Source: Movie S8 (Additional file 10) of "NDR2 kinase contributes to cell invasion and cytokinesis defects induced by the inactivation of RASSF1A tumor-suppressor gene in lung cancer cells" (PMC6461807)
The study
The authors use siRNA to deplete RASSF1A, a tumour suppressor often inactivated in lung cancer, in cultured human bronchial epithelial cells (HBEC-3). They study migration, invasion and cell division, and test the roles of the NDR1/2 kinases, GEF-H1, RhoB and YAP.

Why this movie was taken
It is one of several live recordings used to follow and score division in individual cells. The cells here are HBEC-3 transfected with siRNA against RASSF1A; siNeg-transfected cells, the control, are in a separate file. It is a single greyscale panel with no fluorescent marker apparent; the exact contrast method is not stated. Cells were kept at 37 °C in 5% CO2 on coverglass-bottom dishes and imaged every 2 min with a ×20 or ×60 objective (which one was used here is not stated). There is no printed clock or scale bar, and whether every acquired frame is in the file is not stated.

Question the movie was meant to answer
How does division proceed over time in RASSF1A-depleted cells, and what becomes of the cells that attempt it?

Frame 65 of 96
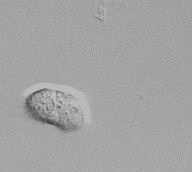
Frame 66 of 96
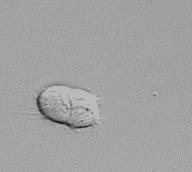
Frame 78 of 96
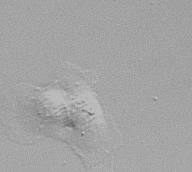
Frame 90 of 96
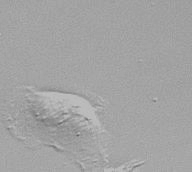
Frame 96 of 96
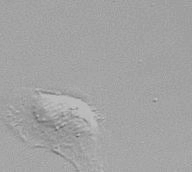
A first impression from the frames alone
Two cells with a sharp boundary become a single dome long after furrow closure. Frames: the contact line is sharpest at about frames 70-72. It breaks up from frame 74, leaving a dark patch that shrinks and is gone by about frame 86. One dome with granules across the middle persists from frame 90 to 96, at steady focus. Established: an uncut intercellular bridge can regress and leave a binucleate cell. Inference: this is unusually late regression, more than two hours after ingression if frames are 2 min apart and none were dropped. Reversal of abscission, post-abscission fusion and overlap of flattened sisters are not excluded.

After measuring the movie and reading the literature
Two nearly divided cells lose their visible boundary
In one lung airway cell lacking RASSF1A, the two halves pinch almost apart, stay pressed together, and about two and a half hours later (at least, if frames are 2 min apart) the line between them fades so that they look like one cell, an ordinary delay for a failed division in this cell type.

No membrane, dye or nuclear marker exists in this file, so whether the two halves truly share one cytoplasm cannot be tested. What can be tested is the optical boundary, in one pair in one movie.

One RASSF1A-depleted bronchial cell is already furrowing when the movie opens. It narrows to a neck by frame 4, with a strand visible until about frame 8. The two round halves then stay in contact and later spread side by side.

The observation holds. The boundary line is strongest at frames 70-73 and falls from 28.2 at frame 72 to 10.4 at frame 76. From frame 78 on it is no stronger than lines found elsewhere in the same cell. It breaks in the middle, leaving pockets at the ends. The lower pocket keeps its size to frame 86 and goes at about 87-90, later than first described. A debris speck stays equally sharp from 66 to 96, so focus drift is not the cause. An injected copy at a quarter strength was always found. From frame 88 there is one dome with one smooth upper edge.

Several results limit the interpretation. The same line sank into texture at frames 58-61, in poorer focus, and came back by 63-68. At frame 66, with the line visible, the thickness saddle was as shallow as at the end. The fading coincides with spreading. A tilted residual boundary is not excluded. I put late regression of an uncut bridge at about 60%, overlap or tight contact of two sisters at about 33%, and fusion after a completed cut at about 5%.

The claim of unusual lateness fails. Neck to breakup is 70 frames, about 140 min at 2 min each; this is a lower bound, since the stage and focus were reset at 65-66 with an unknown gap. In asbestos-treated HBEC, regressing bridges lasted 165 +/- 111 min. Late regression is also documented in human hepatocytes.

It repeats in none of four other division movies, but S4 has only six distinct images and S5 thirteen, while S6 and S7 show no furrow in the frames viewed. The control comparison is therefore not informative, and no role for RASSF1A can be drawn from this pair.

The paper files this movie under cells that never finish abscission, and separately counts binucleate cells. In the parts read, it does not describe or time the merging. The movie may link the two categories, the expected course of a failed abscission. Low interest.

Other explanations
1) Two separate sisters flatten and overlap or adhere so closely that the groove is lost to view: about 33%. For: both lobes spread as the line fades (frames 70-78); a two-lobed thickness map persists to about frame 84; line lost and regained earlier. Against: steady focus, end pocket also lost, one smooth upper edge by frames 88-96, no separation to the last frame.
2) Abscission completed, then fusion: about 5%. For: no visible strand in frames 9-25 (a check and supplied stills). Against: contact can hide a strand; no marker shows a cut.
3) Pure focus or shear-direction artefact: about 2%. Shear is roughly 33-45 degrees, the line was near-vertical as it faded, and debris stays sharp.

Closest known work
Nearest: PMC5355243 (opened). In asbestos-treated HBEC and MeT5A, live imaging shows bridges that fail to cut and regress to binucleate cells; bridge stage 164.79 +/- 111.14 min in HBEC. Same event, cell type and time range; differs in cause and in scored outcome over hundreds of cells. What is left as new is only one unproven example under RASSF1A siRNA.
PMC11090133 (opened): human hepatocyte organoids regress late furrows with impaired midbody anchorage, seen with membrane and tubulin markers. Differs in cell and cause.
PMC4910772 (opened): nanotube-induced binucleated cells; the passages returned gave no timing.
PMC5192180 (search abstract only): abscission-checkpoint failure gives a binucleate outcome.
PMC6702736 (search abstract only): furrow regression and binucleation in fibroblasts.
PMC6461807 (source, opened).

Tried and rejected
Duplicate frames: none, but a stage/focus reset at 65/66. Focus drift as cause of loss in 70-96: rejected by the steady speck. Any-orientation line search: uninformative, texture scored 15-20. Thickness saddle as a merging test: weak, frame 66 scores like the end. Granule texture by side as a mixing test: confounded by flattening, not used. 'Unusually late': rejected against HBEC data. Comparison with control: not testable, clips too short.

